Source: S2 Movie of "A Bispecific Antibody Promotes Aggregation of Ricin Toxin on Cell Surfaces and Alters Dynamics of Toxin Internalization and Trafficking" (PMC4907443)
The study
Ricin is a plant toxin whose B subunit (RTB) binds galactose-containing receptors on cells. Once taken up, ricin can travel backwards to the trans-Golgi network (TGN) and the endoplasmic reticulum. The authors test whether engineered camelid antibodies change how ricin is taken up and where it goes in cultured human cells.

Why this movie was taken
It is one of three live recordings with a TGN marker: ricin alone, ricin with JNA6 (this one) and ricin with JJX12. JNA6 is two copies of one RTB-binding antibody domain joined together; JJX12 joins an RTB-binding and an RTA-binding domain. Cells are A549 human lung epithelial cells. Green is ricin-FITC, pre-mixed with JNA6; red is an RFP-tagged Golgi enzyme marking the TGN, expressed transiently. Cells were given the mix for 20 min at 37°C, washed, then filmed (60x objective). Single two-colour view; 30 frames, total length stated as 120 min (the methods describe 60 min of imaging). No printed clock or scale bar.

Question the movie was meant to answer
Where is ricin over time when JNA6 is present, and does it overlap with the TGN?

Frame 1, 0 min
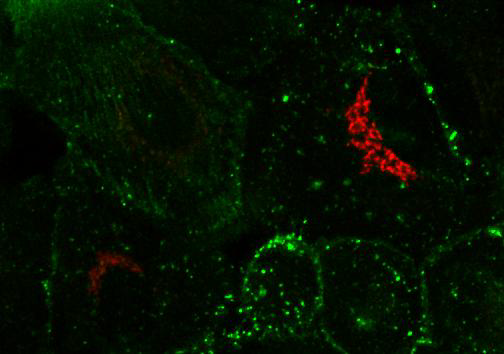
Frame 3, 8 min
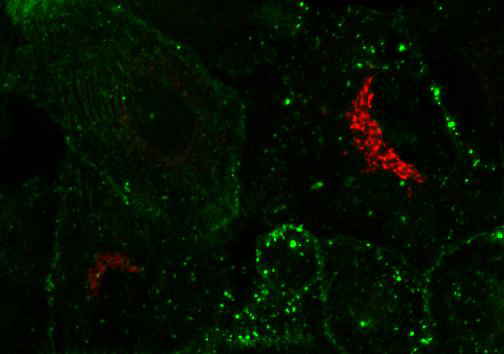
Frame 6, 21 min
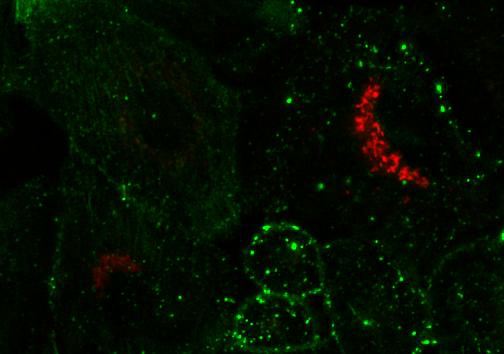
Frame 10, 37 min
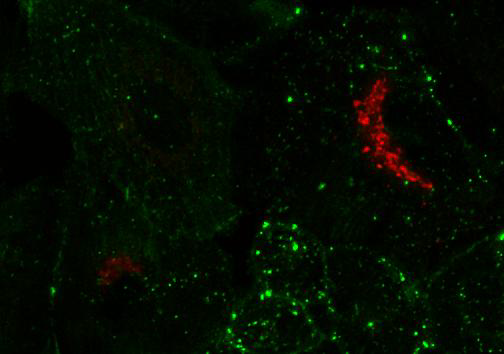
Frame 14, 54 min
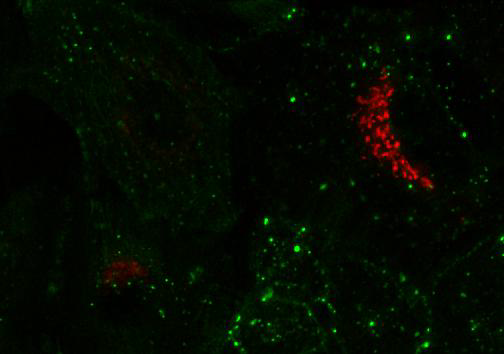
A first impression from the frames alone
Large ricin puncta keep a nearly rigid constellation for two hours, suggesting a basal anchor rather than trafficking endosomes. Seen: by eye these three puncta keep almost the same spacing throughout and share one slow shift, while the Golgi ribbon reshapes and border clusters slide past. They blur together from about 62 min and return together by 99 to 103 min, so they lie at a similar depth. The elongated one keeps a similar tilt for at least the first hour. Seen: the cell-free gap by the large flat cell stays almost free of puncta, also where the margin retreats, which argues against random deposits on glass. Inference: free endosomes should change their spacing over two hours. Ricin cross-linked by two-site JNA6 may be caught in long-lived basal structures such as flat clathrin plaques, adhesions or matrix-bound aggregates. Then the tip punctum's contact with the Golgi would be a projection of something beneath it, not docking. This revises the endosome or lysosome reading in the notes.

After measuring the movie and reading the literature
Some toxin spots stay fixed under moving cells
In this one movie 71 of 499 ricin spots keep a single fixed pattern from start to end across several neighbouring cells while the Golgi shifts, but the three large spots first noticed wobble more than most long-lived spots, and nothing in the movie shows what holds the fixed ones.

What cannot be shown comes first. The movie has no depth series, no surface quench and no marker for ventral or matrix structures, so a basal anchor is untested, and no cause is established.

The first reader saw three large ricin puncta keep their spacing. That holds: their distances vary by 1.4-2.0 px (SD) over the in-focus frames. The tip punctum is lost in frames 22-24 and has two candidates at frame 25, so its late identity is uncertain.

A better rigid reference exists. Of 499 puncta in frame 26, 71 sit at their drift-corrected place in most early and late sharp frames, against a null of 1.7. Selection could force neighbouring regions to agree, so I fitted each region's shift independently. Lower middle, lower right, top and flat-cell regions agree with the ribbon cell in 14, 16, 16 and 12 of 16 frame pairs. The lower-left region agrees in 1 of 16, and the flat cell contributes only five spots. Meanwhile the Golgi centroid moves (+17, -10) px against about (+7, +1) for the set. A pattern shared across cells is most simply fixed to the dish. It fades and returns with focus, which suggests a thin low layer; that step is inference.

The three named puncta are not clearly part of it. They slip by about 1, 2 and 3 px, and their jitter is above the median of unselected long-lived spots (1.1-1.3 against 0.68 px). They rank 14th to 22nd of 72, so they are not outliers. The tip punctum fades last, which speaks against a shared depth. Confined vesicles are a fair reading, since endosomes can jiggle in place, but only a little more likely than loosely held deposits. In frames 1-14 the tip punctum follows the drift rather than the ribbon, so stable Golgi docking is unlikely for this one spot.

The gap argument against glass deposits is weak, because about two spots would be expected there. Cross-linking by JNA6 is not needed: short-term stillness above null occurs in 4 of 5 other movies, including both with ricin alone, and is absent in S6. The two JNA6 movies do have the highest fractions, but focus is unmatched. No other movie clearly shows persistence to the end.

Static plaques on glass and lectin-labelled membrane remnants are known. The paper does not analyse motion in the figures and text I read; S3-S5 Figs were unavailable. What is left as new is modest: one movie in which some ricin puncta form a fixed pattern across cells.

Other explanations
A. Deposits on glass or matrix. For: fixed frame across cells. Against: in the dark cell-free mask 1 detection in 8,942 px per late frame; but f1-5 had 6-11 there, the mask comes from the movie's own green signal, and only about 2 set members would be expected in the main gap, so the test is weak. About 25%.

B. Clathrin plaques or adhesions. For: static and ventral on glass. Against: no marker; lifetimes in the papers read were about 4.5 min or capped by 5 min movies. About 25%.

C. Membrane remnants or migrasome-like structures. For: another lectin labels these live. Against: no fibre chains seen, few in the gap. About 25%.

D. Confined endosomes. For: many endosomes jiggle in place (seconds scale). Against, for the set: a common shift in independently fitted regions. About 20% for the set; favoured for the large three.

E. Camera, repeated-frame or tracking artefact. Against: spots drift about 9 px on the camera, every frame differs, strict null 1.7 versus 71. <3%.

F. JNA6 cross-linking as cause. Against: short-term stillness also with ricin alone; the paper gives 1:1 and 2:1 complexes for JNA6. For: S2 and S5, both JNA6, have the highest fractions (20% and 13%, versus 10% and 5% with ricin alone), but with 1-2 movies each and unmatched focus. About 10%, not excluded.

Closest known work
Nearest opened: PMC6148028 (passages): static clathrin plaques on glass from frustrated endocytosis. Same: still ventral spots. Differs: AP-2 in HeLa, 5 min movies, no toxin.
PMC2731173 (passages): plaques only on the adherent surface, about 271 s lifetime.
PMC6389894 (passages): the lectin WGA labels migrasomes and retraction fibres live. Same: lectin on substrate-attached membrane. Differs: other lectin, outside the cell body.
PMC8394768 (passages): many endosomes jiggle in place, seconds scale. Closest to the three large puncta.
PMC4907443 (source): same movie, no motion analysis.
Not opened (search abstract only): PMC10225744, PMC3634765.
Left as new: only that ricin-FITC puncta in one A549 movie include a pattern fixed across several cells.

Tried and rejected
Nearest-neighbour tracks jumped for T and B in defocus; replaced by re-seeded fits. My first comparison of jitter (named 1.0-1.5 px versus 0.43-0.46) is biased, because the set was chosen for stillness; the unselected comparison shrinks the difference and I use that. My first claim of equal displacement in every region was partly forced by selection; the independent fits support 4 of 5 other regions and reject the lower-left one. A smoothed-green gap mask is circular; a mask from f17-24 is better but weak. Matching across defocused frames finds little (f4→16 0.07). Searches for ricin in basal or immobile puncta gave nothing closer.

